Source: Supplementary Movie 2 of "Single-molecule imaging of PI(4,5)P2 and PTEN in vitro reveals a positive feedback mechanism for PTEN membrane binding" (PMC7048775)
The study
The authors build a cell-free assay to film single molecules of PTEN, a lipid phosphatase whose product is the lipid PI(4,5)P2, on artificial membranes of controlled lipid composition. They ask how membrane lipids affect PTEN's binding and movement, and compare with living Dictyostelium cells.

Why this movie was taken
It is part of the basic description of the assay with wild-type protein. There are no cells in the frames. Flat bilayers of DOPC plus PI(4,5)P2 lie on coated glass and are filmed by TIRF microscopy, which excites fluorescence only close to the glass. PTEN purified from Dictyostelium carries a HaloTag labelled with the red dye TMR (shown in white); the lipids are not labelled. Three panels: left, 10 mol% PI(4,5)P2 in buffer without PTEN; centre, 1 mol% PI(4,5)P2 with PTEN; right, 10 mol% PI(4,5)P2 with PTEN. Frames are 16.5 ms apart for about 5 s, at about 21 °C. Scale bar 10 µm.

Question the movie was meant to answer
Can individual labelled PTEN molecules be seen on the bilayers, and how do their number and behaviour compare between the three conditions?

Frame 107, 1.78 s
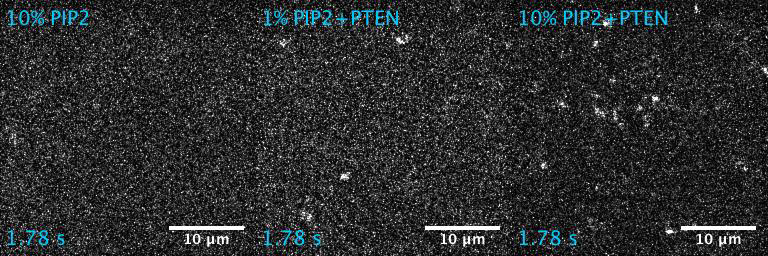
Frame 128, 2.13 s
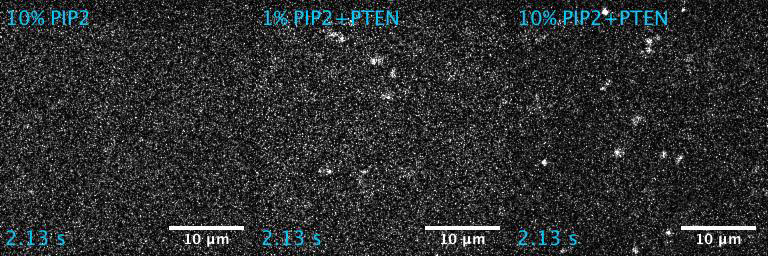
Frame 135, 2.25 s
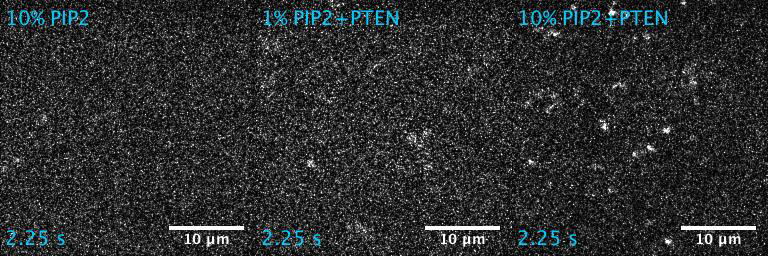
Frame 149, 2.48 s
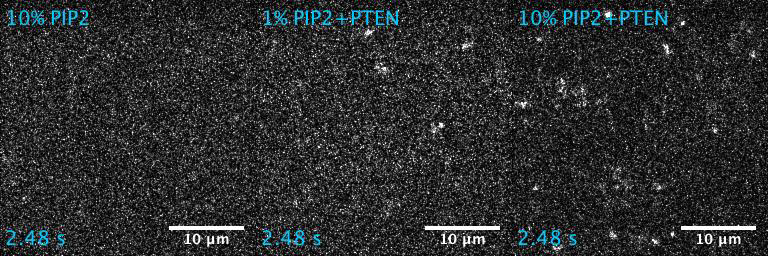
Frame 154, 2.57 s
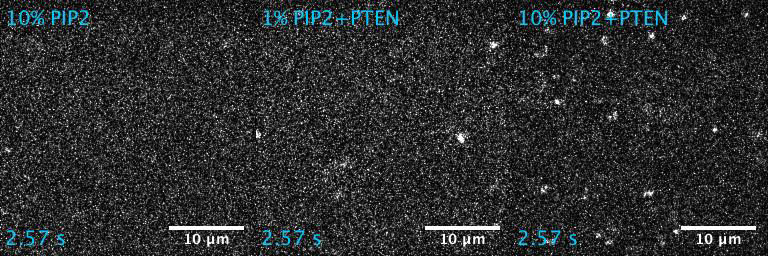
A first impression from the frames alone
PTEN on sparse PI(4,5)P2 seems to step farther than the lipid that should anchor it. Seen: linkable spots at 1% typically move about 1.5 µm per 16.5 ms exposure, against about 0.8-1 µm at 10%. The notes cite about 0.7 µm for labelled PI(4,5)P2 in separate bilayers at both compositions. Knowledge: a protein firmly tied to a lipid should not diffuse faster than it. Inference: at 1% PTEN may release and rebind close by (hopping through the thin solution layer), or slide on weak contacts with DOPC, with each extra PI(4,5)P2 contact adding drag at 10%. Wrong links between different molecules would also inflate the steps.

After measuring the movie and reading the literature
PTEN outrunning its lipid: seen once, cause unproven
In the one available movie, spots on a membrane poor in PTEN's lipid step farther than that lipid does in a separate movie, but in the frames named by the first reader spots seen without any PTEN step about as far, so the lead cannot be credited to PTEN.

First, what is missing or came out against the claim. It needs PTEN and labelled lipid in the same bilayer, a PTEN-free 1% blank, shorter exposures and repeat movies; none exists here. The nearest available blank, a PTEN-free 10% bilayer in the same dye channel, comes out against it in the frames the reader named: its few moving spots step as far as those with PTEN (mean-square step 1.33 and 1.43 µm² per frame).

PTEN grips membranes through several PI(4,5)P2 contacts, so it should move more freely where that lipid is sparse. In this movie it does: 1.85 µm² at 1% against 0.98 at 10%, about 1.2 and 0.9 µm per step. In the reader's frames alone the difference is weaker (5.5% of bootstraps at or below zero). The paper reports this slowing: 5.0 to 3.2 µm²/s (Fig. 2e).

The lead over the lipid is also present as a measurement, in 1 of 1 movie. Labelled lipid at 1% gives 0.76. Merging nearby detections leaves 1.14 against 0.64, above lipid in all 200 bootstraps. Simulated lipid-like motion stays below 0.8, and its spot splitting adds only about 10%, so neither false links nor splitting explains the gap. That overturned my own first reading.

What fails is attribution. After merging, 1% PTEN does not differ from PTEN-free spots (20.5% at or below zero). Unmerged over the whole movie it does (0.5%), mainly because of the first 100 frames, where 1% PTEN reads 3.47 and buffer 0.67; this speaks for a real PTEN signal, but it fades to 1.23 by the last third. The lipid was filmed with another dye in another bilayer, and wild-type PTEN on 10% differs fourfold between two movies. Isolated longer tracks show 1.27 for PTEN, 1.10 for lipid and 1.13 for buffer, though they favour slow molecules. PTEN-N4, a weak binder, moves at lipid speed on 10% (0.88). The authors' 12-movie average at 1% matches the lipid.

Hopping remains possible. Extra same-frame pairs at 1% exceed simulated diffusion, and a short link limit would hide long steps. PTEN hopping was described in Dictyostelium cells in 2014, and C2 domains hop on bilayers. These 16.5 ms exposures cannot separate hopping, sliding or passing solution molecules.

Conclusion: slowing by PI(4,5)P2 is seen and published. The longer-than-lipid steps are seen once; their cause, and whether they belong to PTEN, is untested.

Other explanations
1. Release and rebinding nearby (hopping), about 17%. For: steps above 1.5 µm are commoner than for lipid (0.36 vs -0.02); extra same-frame pairs beyond simulated diffusion, as a hop within one exposure could give; PTEN hops in cells. Against: N4, which also binds briefly, shows no excess on 10% (0.88); buffer spots are as fast in the reader's frames. Deciding test (short exposures, added viscosity, competitor) cannot be run here.
2. Dissolved or gap-trapped molecules crossing the TIRF field, about 10%. For: cloudy, brief signals, same-frame pairs. Against: not separable here; persisting spots show the same step size (1.91).
3. Sliding on weak DOPC contacts, about 8%. For: the paper's PTEN on pure PC plots near 5.7 against lipid 5.2 µm²/s. Against: that gap is within the spread; red lipid LRB-DOPE plots higher still, near 6.6 (bar reading); N4 is lipid-like.
4. Wrong links or spot splitting as sole cause, about 5%. For: thirds vary; merging lowers 1.85 to 1.14. Against: simulations do not reproduce the excess at lipid speed.

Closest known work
Nearest opened: PMC4161299 (passages), Yasui, Matsuoka and Ueda 2014: PTEN hops on living Dictyostelium membrane, within about 2 µm, rebinding probability about 0.08. Same protein, overlapping authors; differs in being in cells. PMC4671060 (passages): C2 domains make heavy-tailed bulk-mediated jumps on supported bilayers; same proposed mechanism, different protein. PMC7048775 (source, opened): reports the slowing with PI(4,5)P2 and lipid-equal speed at 1%. PMC3323581 and PMC5813967 were seen in search only. What would be left as new: PTEN hopping on a pure lipid bilayer with sparse PI(4,5)P2, which is untested here.

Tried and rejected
Splitting of smeared spots as the main cause: proposed in my first draft, rejected by simulation. Far-lag background alone: unstable when the movie is halved (1% lipid 3.55 vs 0.45), replaced by a fitted flat background. Two-component fits: not used as evidence of states. Flow: about 0.03 µm per frame, rejected. Dim detections alone: 1% PTEN stays at 1.4-1.9 at higher thresholds, rejected. Newly appeared against persisting spots: no difference at 1% (1.89 vs 1.91), so the excess is not confined to first-frame spots.

